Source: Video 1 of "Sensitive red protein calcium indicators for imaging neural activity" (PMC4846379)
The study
The authors engineer red fluorescent calcium indicators by mutating existing ones, and test them in cultured neurons and in living mice, fruit flies, zebrafish and worms.

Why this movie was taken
It is part of the test of one new indicator, jRGECO1a (based on the red protein mApple, kept out of the nucleus by an export signal), in mouse primary visual cortex (V1). Neurons were infected with a virus carrying jRGECO1a under the neuronal synapsin1 promoter. Layer 2/3 was imaged by two-photon microscopy through a cranial window in an anaesthetised mouse. Single grey-scale panel; the indicator gets brighter when calcium rises (whether raw or baseline-corrected signal is displayed is not stated). Moving gratings in eight directions were shown to the opposite eye, 4 s each, alternating with 4 s of blank screen. A yellow arrowhead marks when a grating is on and its direction. Field 250 x 250 µm, 15 Hz, 5-frame moving average; printed clock 0.20 to 319.67 s.

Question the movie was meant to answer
Does the fluorescence of individual neurons change during the visual stimuli, and if so, in which cells, when, and for which directions?

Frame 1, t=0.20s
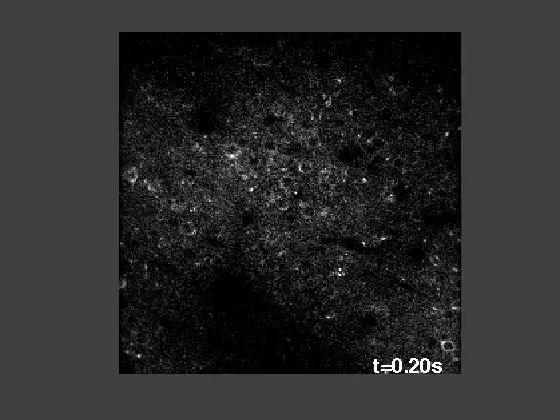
The tissue is layer 2/3 of mouse visual cortex, where mostly excitatory pyramidal neurons and fewer inhibitory interneurons sit in a dense felt of dendrites and axons, the neuropil. Signals from the eye arrive through the thalamus and layer 4. When a neuron fires, voltage-gated channels let calcium in; calcium-bound calmodulin in jRGECO1a then changes the protein's shape and brightens its mApple chromophore, so brightness reports recent spiking with a lag. In mouse V1, many pyramidal cells are known to prefer certain orientations or directions, with neighbours often preferring different ones. The gratings test whether the indicator reveals such selectivity cell by cell.

At present the network appears to be near rest: no arrowhead is shown, so the screen should be blank, and the neuropil gives only a dim, grainy glow. A few somata stand out as thin rings, clearest at the lower right edge and the left edge, because the export signal keeps indicator in the cytoplasm around a dark nucleus. One frame cannot tell whether these cells are active or simply express more indicator. The small bright spots may be processes or indicator trapped in lysosomes, as reported for mApple-based sensors. The larger dark patches are probably blood vessels, which neither express indicator nor transmit light well from below.

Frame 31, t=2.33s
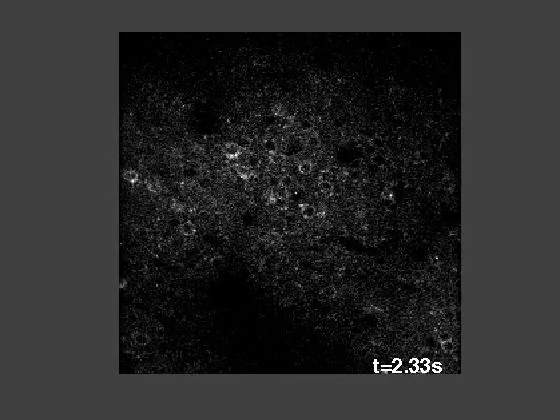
The network stays in its unstimulated state, with no arrowhead shown, and its activity appears sparse and uncoordinated. The neuropil glow sinks by about a sixth and many of the small bright spots fade within about a second, most clearly around the lower-right vessel. The lower-right soma also dims by 0.73 s and does not recover. This fits calcium being pumped out of processes and cells that were active just before recording began. The field holds its position, so a change of focus is a less likely cause.

Meanwhile a few somata near the centre and left of centre look clearer, one showing a distinct cytoplasmic ring by 2.33 s. Their own signal does not rise, however; they stand out because the neuropil around them dims. They are therefore probably resting cells seen through the indicator that fills their cytoplasm, with no sign of new spiking.

The fading spots are unlikely to be lysosomal indicator, which should not change this fast in a fixed focal plane; one steadier spot near the centre remains a better candidate. This interval gives a blank-screen baseline for judging grating responses.

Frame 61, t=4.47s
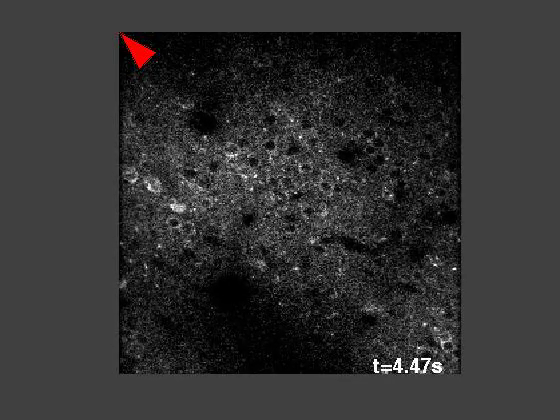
One layer 2/3 neuron has a large calcium transient without help from the grating. Its soma, at left of centre, is inconspicuous at 3.40 s, is the brightest cell at 3.93 s with a thin process (probably a dendrite) lit beside it, and has partly dimmed by 4.47 s. The arrowhead appears only after that peak, so this was probably a spontaneous burst of spikes, with calcium then being pumped out. The neighbouring soma towards the left edge also brightens by 3.93 s but holds its signal, so a grating contribution to its later signal cannot be excluded.

The neuropil brightens from 2.87 s, also before the grating, rising by more than half by 3.93 s. A spontaneous wave of network input, common under anaesthesia, could do this. Several central rings give way to dark discs at the same time. The field does not shift and the somata do not lose signal, so these are quiet cells and nuclei now set against a brighter neuropil.

The central steady spot dips only briefly, at 2.87 s, and is back by 3.40 s, so it stays a candidate for trapped indicator. No clear grating response is visible yet.

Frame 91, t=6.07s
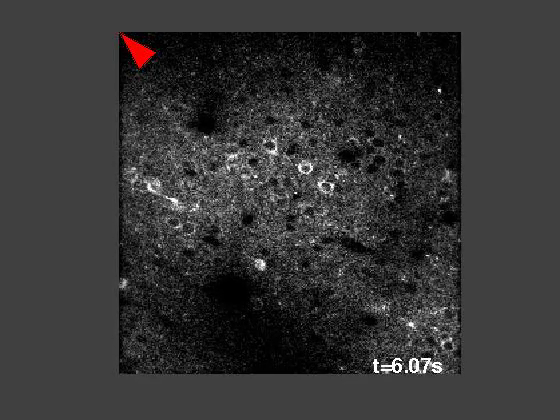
A subset of layer 2/3 neurons now appears to respond to the grating, whose direction is unchanged. Near the centre, one soma lights as a ring by 5.00 s, weakens at 5.53 s and recovers by 6.07 s. A neighbour, faint at first, and a third cell are bright only at 6.07 s. Nearby somata stay dark, which argues against a general focal shift and fits selective synaptic drive producing spikes and calcium entry. The waxing and waning may follow the grating's bars, as in simple cells, but sampling is too sparse to tell.

A soma beside the large lower vessel builds up steadily and holds its signal, whereas a ring below the earlier bursting cell peaks only briefly at 5.53 s.

The bursting cell dims little further and settles about midway between its rest and its peak, so the grating may now be driving it too. A process running to its brighter neighbour strengthens, so that process probably belongs to the neighbour, not to the bursting cell as my last note implied. One direction and one trial cannot yet establish tuning or exclude spontaneous firing.

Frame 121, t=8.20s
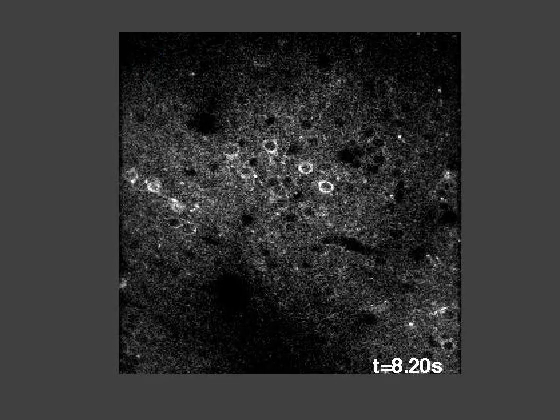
The central layer 2/3 neurons remain active through the rest of the grating, each on its own schedule. The middle cell of the trio peaks at 7.13 s, the upper-left cell keeps a clear ring throughout, and the third alternates, faint at 6.60 and 7.67 s but bright at 7.13 s and brightest at 8.20 s, just after the arrowhead disappears. That last signal probably reflects spikes near the end of the grating whose calcium has not yet been cleared, though an offset response or spontaneous burst is possible. Its roughly one-second rhythm could follow passing bars, since many V1 cells imaged with this indicator follow 1 Hz gratings [PMC6181368], but sampling this coarse could also create it.

The soma beside the large vessel fades from 6.60 s while the grating is still on, so it does not hold its signal; either its drive adapted or it fired a spontaneous burst.

The leftmost process thins a little at 6.60 and 8.20 s. The field keeps its position and sharpness at those times, so its calcium probably rises and falls too, while the soma it joins stays bright throughout.

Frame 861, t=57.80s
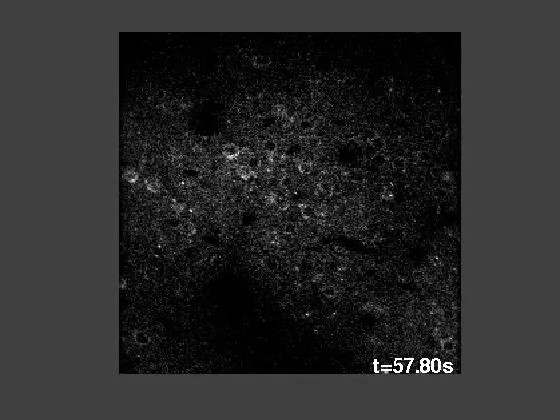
Layer 2/3 runs through the next six directions, and each lights its own few neurons while the neuropil brightens every time. Rightward motion (28–32 s) makes a soma to the right of the large lower vessel the brightest cell, with a ring on that vessel's flank. Upward (12–16 s) and downward (44–48 s) motion both light a soma on the lower flank of the vessel right of centre. Up-right and down-left motion both light another on its upper flank. Opposite directions sharing a cell fits orientation tuning, although each has been shown once.

The trio stays quiet during this down-left grating (52–56 s), its somata dark discs in brighter neuropil. Visual input probably reaches the patch without bringing these cells to strong spiking. The middle cell did fire for down-right (36–40 s), opposite to the first direction but more weakly, so the silence fits a preferred axis; adaptation or anaesthetic state could contribute.

The upper-flank soma does not flash just once: it brightens at 52.47, 53.53 and 55.67 s, roughly at multiples of one second, as passing bars might cause. The leftmost soma stays visible on blank screens and hardly changes, suggesting high indicator content, whereas its neighbour brightens strongly for down-right.

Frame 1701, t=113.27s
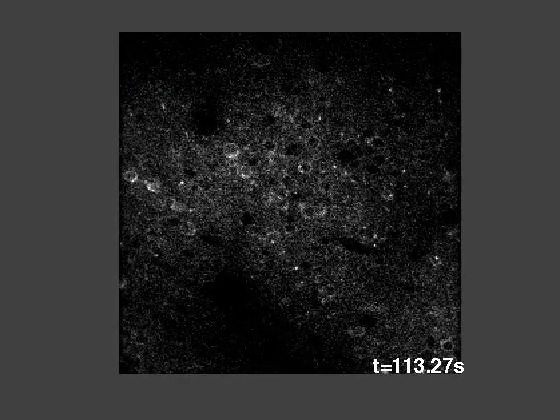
Some layer 2/3 neurons fire after a grating ends. A lower-right soma is dark during gratings but lights 0.7–1.8 s after the leftward, upward, up-right, rightward, down-right and downward ones (first samples 65.8, 80.7, 88.7, 97.3, 105.8 and 112.7 s). At 106.33 s a ring right of centre and fine processes toward the upper right join it. A soma beside the upper-left vessel then peaks with a long process, probably a dendrite, at 106.87 s and is nearly dark again by 109 s. The neuropil swells too.

The repeated delay favours activity triggered by grating offset over a chance spontaneous burst, and its indifference to direction sets it apart from tuned responses. Rebound excitation or release from inhibition may cause it. In awake mice V1 is known to reactivate hundreds of milliseconds after brief flashes [PMC4537103], a different stimulus.

The gratings also have repeats now. When the first direction returns (68–72 s), the trio's middle and upper-left cells and the left-of-centre cells fire again, though the third barely does. The soma that led for rightward motion leads for leftward too (60–64 s). During the downward grating the neuropil brightens around mostly dark somata.

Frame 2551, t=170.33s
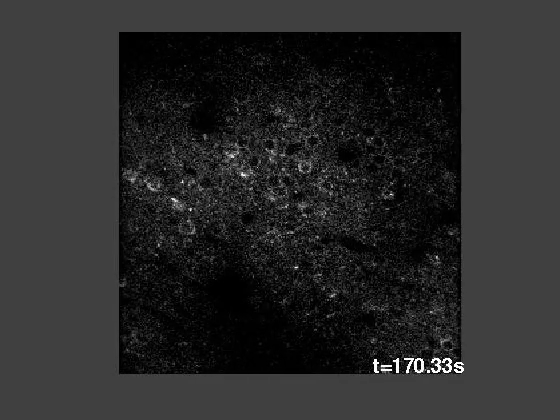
The central trio of layer 2/3 neurons responds again to motion along the first grating's axis, which makes spontaneous firing an unlikely explanation. The first direction returns at 132–136 s and drives mainly the middle cell. Its opposite follows at 164–168 s: the middle cell lights by 164.47 s, the upper-left cell is strongest at 166.07 s, and the third peaks at 168.20 s, just after offset, as it did at 8.20 s. By 170.33 s all three have dimmed, presumably as calcium is pumped out. The upper-left cell fires even more strongly for leftward (124–128 s) and rightward (156–160 s) motion, so the three do not share one preference.

A ring on the right flank of the large lower vessel also lights, while most neighbours stay dark. It was still bright from the rightward grating at 160.2 s, and it lies about 27 µm from the vessel-side soma of the first grating, which stays dark. They are two cells.

The left-of-centre cell and its process brighten between 163.93 and 164.47 s and hold to 168.20 s, so the cell that burst before the first grating is visually driven as well. On blank screens the lower-right offset cell keeps firing (for example 129.3 and 137.8 s), and a lone soma beside the upper-left vessel flashes at 155.40 s.

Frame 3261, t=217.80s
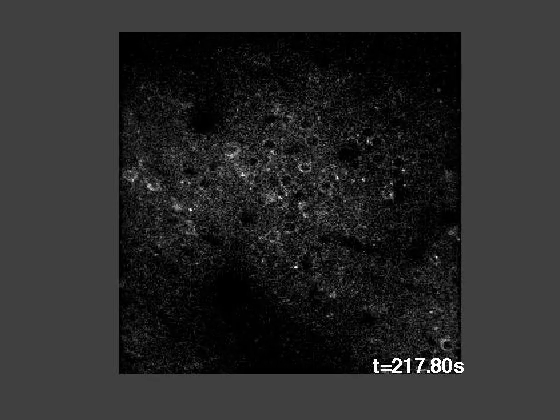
A different set of layer 2/3 neurons responds to the grating, which drifts toward the upper right. A soma on the upper flank of the vessel right of centre is faint at 212.47 s, forms a bright ring by 213.53 s, peaks at 214.60 s with a neighbour lit beside it, and is near baseline by 216.73 s. Its peaks fall about one second apart, as passing bars would produce. A central soma follows later, peaking at 215.67 s. The neuropil rises and falls with the grating around somata that mostly stay dark, again suggesting broad input but selective spiking.

This direction is the reverse of the down-left grating that first lit the same upper-flank soma and lights it again, more weakly, at 180–184 s. It has answered every up-right grating so far at similar strength, so it prefers this axis, probably with a direction bias. The middle cell of the trio likewise fires strongly when the first direction returns (196–200 s).

On the blank screen after the upward grating, the lower-right soma lights at 208.73 s, and the ring right of centre and upper-right processes at 209.27 s. These are the cells of the 106.33 s event, at a similar delay after a different direction. That favours a direction-independent offset response over a spontaneous burst.

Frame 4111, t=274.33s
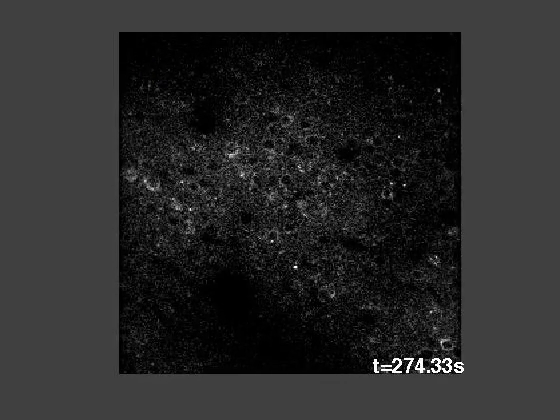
Layer 2/3 receives widespread visual input again, yet only a few somata respond clearly, this time to an upward grating. The neuropil brightens by 269.00 s, peaks near 270.07 s and sinks by 274.33 s, while most central somata stay dark discs. A soma well to the right of the large lower vessel lights as a ring by 269.00 s, peaks at 270.07 s and fades by 273.27 s. It overlaps another neuron about 8–10 µm away that dominates during rightward (220–224 s) and leftward (252–256 s) motion; the ring itself answers upward and downward gratings. It is also a different cell from those lit beside the vessel in the first and 21st gratings.

Two somata flank the vessel right of centre. The lower one is the main responder now and fired most strongly for downward motion (236–240 s). The upper one, which prefers the diagonal, lights only weakly. Neighbours with different preferences fit the intermixed tuning known in mouse V1.

The first direction returns at 260–264 s and drives the trio's middle and third cells again, so the central ring at 266.33 s is calcium lingering from that response. A separate upper ring peaks then on the blank screen, perhaps spontaneously. The field then returns to much the same resting state as at 217.80 s.

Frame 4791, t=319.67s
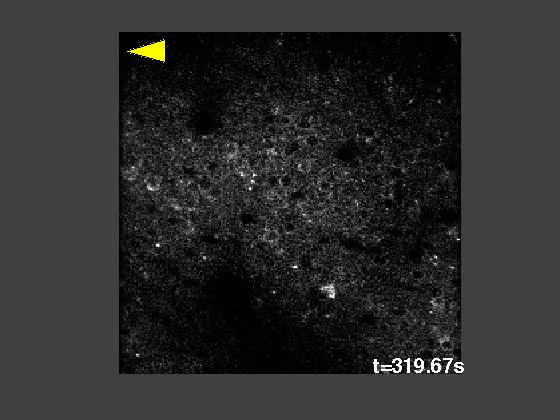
Layer 2/3 activates different sets of neurons for two adjacent directions. Late in the down-left grating a soma below the trio, a right-edge soma and a central ring are bright, peaking at 310.6–311.1 s, and weaken after offset as calcium clears. The central ring lies some 20 µm from the trio's nearest cell; the trio itself stays dark, so its silence for down-left motion repeats. A soma beside the upper-left vessel climbs during the grating and peaks at 312.20 s, as the arrowhead disappears. It brightened in each earlier down-left grating too, so this is probably a tuned response running past the end.

During the leftward grating the neuropil brightens by 317.53 s and most central somata stay dark. A soma to the right of the large lower vessel is inconspicuous at 316.47 s, very bright at 318.60 s and dimmer by 319.67 s with the grating still on. This neuron has answered every leftward and rightward grating, so it is tuned for horizontal motion. It was lit about half as strongly for down-left motion at 309–312 s, showing some spread to the neighbouring direction.

The soma below the trio and the right-edge soma fired strongly in this cycle only (from 276–280 s), so responsiveness also drifts between repeats.

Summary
Layer 2/3 neurons receive visual input through their dendrites, and calcium enters their somata when they spike; jRGECO1a brightens, then dims as calcium is cleared. The field drifts by less than 1 µm, so cells can be followed throughout. Eight directions cycle every 64 s, so each is shown five times.

A cell at left of centre burst at 3.93 s, before any grating. After that, direction decided which cells fired. The middle cell of a central trio answered all five gratings of the first direction (4–8, 68–72, 132–136, 196–200 and 260–264 s) and, more weakly, most of the opposite. A soma right of the large lower vessel answered every leftward and rightward grating, and one overlapping it answered upward and nearly all downward ones. Two somata on either side of the vessel right of centre preferred up-right/down-left and up/down. The neuropil brightened with all 40 gratings while most somata stayed dark. A few cells fired after gratings ended.

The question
The movie answers it: individual neurons change fluorescence with the gratings, and the set depends on direction. Of 153 active spots, both somata and processes, 63 varied with direction across the five repeats (p < 0.01, shuffled directions), where one or two would be expected by chance. In 55 of these the opposite direction gave at least 30% of the best response, so most were tuned to orientation more than to a single direction.

Responses began within about a second of onset, often waxed and waned during the 4 s, and mostly faded within a few seconds of offset. Neighbours, even overlapping somata, could prefer different directions. Reliability varied: the lower soma bright at 6.07 s fired strongly only in the first cycle, while two cells active at 311.67 s did so only in the last. One trial is therefore weak evidence about a cell, and the trio's silence for down-left motion is convincing because it held for the middle and upper-left cells in all five repeats.

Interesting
1. One lower-right soma fired after gratings instead of during them. It lit after 16 of the 39 completed gratings, covering all eight directions, usually 0.7–2 s after offset and mainly between 65 and 154 s. Other somata and processes joined at 106.33 and 209.27 s. An offset-triggered rebound is more likely than chance network bursts. Late V1 reactivation is known after brief flashes in awake mice [PMC4537103], but its link to this is a guess. Varying grating duration, and comparing fading with abrupt offsets, would test it.

2. Neuropil brightened by a similar average amount for every direction while few somata did. Mixed-tuning input probably reaches the patch without driving most cells to strong spiking; neuropil is also reported to be more reliable than somata in mouse V1 [PMC5519560]. Weak spiking could go undetected. Axon- or dendrite-restricted indicators with cell recordings would test it.

3. Several tuned cells brightened about once per second, at the same times in each repeat and hardly at all for orthogonal gratings. This suggests that spiking follows passing bars; 1 Hz gratings are known to modulate V1 cells imaged with this indicator [PMC6181368], but the temporal frequency here is not stated. The trio's third cell was brightest just after offset in four of five first-direction gratings, which could be the last bar or an offset response. Changing temporal frequency and duration would separate them.

